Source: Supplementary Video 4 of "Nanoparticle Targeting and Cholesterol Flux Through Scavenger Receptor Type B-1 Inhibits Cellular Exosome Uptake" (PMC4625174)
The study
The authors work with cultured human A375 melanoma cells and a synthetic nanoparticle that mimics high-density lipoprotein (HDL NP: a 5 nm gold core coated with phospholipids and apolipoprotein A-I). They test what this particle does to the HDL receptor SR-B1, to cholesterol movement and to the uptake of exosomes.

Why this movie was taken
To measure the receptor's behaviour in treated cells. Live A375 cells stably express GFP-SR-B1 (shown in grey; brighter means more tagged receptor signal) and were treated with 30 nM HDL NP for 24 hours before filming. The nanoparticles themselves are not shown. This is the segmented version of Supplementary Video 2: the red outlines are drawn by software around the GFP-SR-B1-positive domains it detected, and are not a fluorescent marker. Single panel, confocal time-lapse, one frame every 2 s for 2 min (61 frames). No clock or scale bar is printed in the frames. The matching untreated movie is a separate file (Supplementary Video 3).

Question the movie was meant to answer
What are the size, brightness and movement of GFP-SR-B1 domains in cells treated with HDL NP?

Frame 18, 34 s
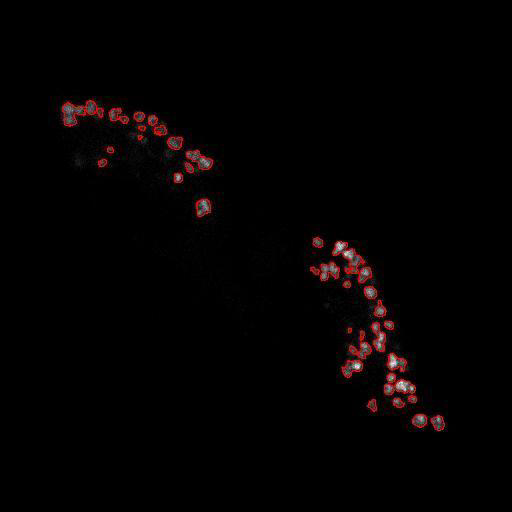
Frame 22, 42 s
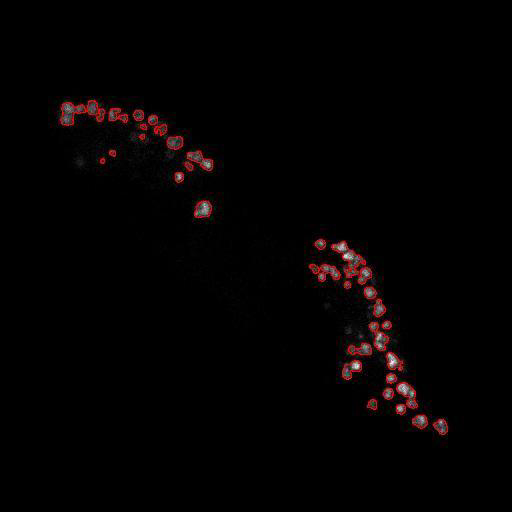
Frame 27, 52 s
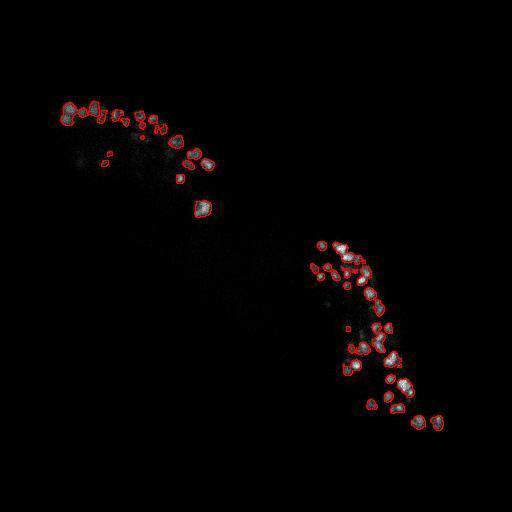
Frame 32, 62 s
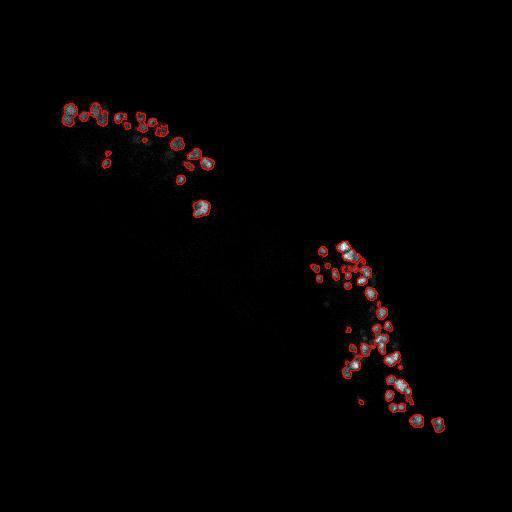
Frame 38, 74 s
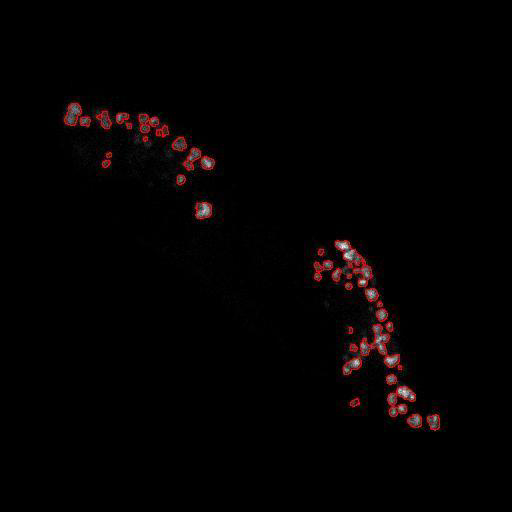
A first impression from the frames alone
One isolated perinuclear domain gains signal, changes shape and keeps the gain without travelling. Seen: the domain is a compact oval until about 30 s. It then becomes broader and squarer, brightens by about 60% by 60 s (measured in the notes), and stays bright as a wide, lobed body to 120 s. It barely moves, and no outlined domain is seen joining it. The upper band as a whole gained only a few percent, so a general focus or illumination change is unlikely. Inference: it could be a sorting or multivesicular endosome, or a vesicle cluster, gathering receptor from carriers too faint to detect. A body turning or rising into focus could look the same, although most focus changes elsewhere in this movie reversed within about 20 s and this one did not.

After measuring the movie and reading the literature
A receptor-bearing body turns and brightens in place
One lobed GFP-SR-B1 body (1 of 20 spots that could be followed in this movie) brightens by about 75 to 85 percent and turns by roughly 90 degrees almost on the spot, but a single focal plane cannot tell whether it gained receptor or moved further into view.

What caused the brightening is not shown, and two tests of my first explanation failed to support it. What is seen is firm but is one body in one cell. In the raw movie the isolated domain stays level for 28 s, rises over the next 30 s and ends about 1.8 times its starting signal, whichever aperture is used. Of 20 spots that could be followed throughout, it alone does this; the next rose 1.18 times. Another 26 of 46 starting spots were lost, so the count favours slow, lasting spots. The bands of receptor change by less than 10 percent.

The change of shape is largely a turn. The lobed pattern at 20-28 s fits the pattern 20 s later far better after 45 degrees of rotation (0.69 to 0.96), and planted turns are recovered within 5 degrees. The body swings back slightly, turns, pauses and turns again, about 115 degrees from 26 to 104 s by direct matching, less by summing small steps. In a survey it is the only one of 20 to do so here, but 1 of 26 spots in the exosome movie also turns, without brightening. Nothing ties the behaviour to the nanoparticle.

I had proposed that a turning body also rose into focus. Turning and brightening are not significantly linked in time: the signal climbs at 48-60 s while the angle is fixed, and the last large turn adds little. Nor does blurring the late image reproduce the early one, although the same test works on an untreated spot that does come into focus. A thick body showing a different slice would escape that test, and the early gain is nearly a uniform scaling, so I keep axial shift or roll as the first choice, at 45 percent. Real arrival of receptor rises to 35 percent, since the later light is local, though no carrier was seen. Altered GFP brightness takes 15. Persistence, the first reader's argument against focus, does not hold: the untreated spot also stays bright for over a minute.

The paper gives group values for size, brightness and speed, and its Fig. 3a draws this domain's short curved track; no figure I opened follows its brightness or its turning. Stepwise turning of paused endosomes is known, and confusion of rotation with vertical movement is a recognised difficulty. What remains is one more example, in an SR-B1 compartment of unknown identity, and a caution that centre tracking misses turning. Fast z-stacks and bleaching would decide the cause.

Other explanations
(1) Real receptor gain by fusion or docking of carriers, possibly from above or below the plane: about 35% (raised from 25%). For: integrated signal, area and peak rise and stay; no blur signature; later light is local. Against: no discrete carrier is seen entering at high gain; the early rise is nearly uniform over the body. (2) GFP photophysics, such as luminal pH or less quenching by gold: about 15%. For: near-uniform early scaling without blur. Against: no other followed domain in this movie does it (0 of 19 above 1.18x); no pH or gold readout. (3) Global focus, lamp or stage: about 3%; bands within 10%, though mean frame level creeps from 4.5 to 5.2 grey levels and the upper band loses a little sharpness (1.35 to 1.27). (4) Segmentation, compression or display artefact: about 2%; seen in the raw movie, unsaturated, no duplicate frames.

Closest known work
Nearest: PMC11304332 (opened): single endosomes turn in discontinuous steps, about 22-36 degrees per event, during pauses and runs, measured with gold nanorods. Same: turning while almost stationary, in steps with pauses. Different: there a nanorod-filled endosome, hundreds of events; here the lobed image of one large GFP-SR-B1 body. Left as new: only one further example, in an SR-B1 compartment. PMC5638882 (opened): calls separating rotation from z movement a long-standing challenge; same ambiguity, different probe. PMC4786789 (opened): the same nanoparticle family reaches early-endosome-like and multivesicular-body-like structures in A375 cells by electron microscopy; no live dynamics. PMC11585690 (opened): GFP-SR-BI variant 1 correlates with early and late endosome markers when lipoprotein is present, but not with the CHMP2B marker; endothelial cells, no comparable movie found in the passages read. PMC12937800 (abstract only): vesicle pauses are active motor-driven states.

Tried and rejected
Coupling of turning to gain: tested, not supported. Whole-body defocus: tested with a positive control, not supported. Global focus or lamp: bands flat. Aperture effect: same with four apertures. Visible carrier joining: none seen. Three hand-picked control vesicles gained at most 0.07 in match from turning, one at 25-35 degrees; round vesicles cannot reveal a turn, so absence elsewhere is weak evidence. Nanoparticle specificity: cannot be claimed, as one dimming spot turns in the exosome movie and 4 of 7 untreated spots brighten. Lobe tracking was lost after about 48 s. Outline areas decoded from red contours broke and are not used. Not possible here: z-stack, photobleaching, Rab or CD63 markers.

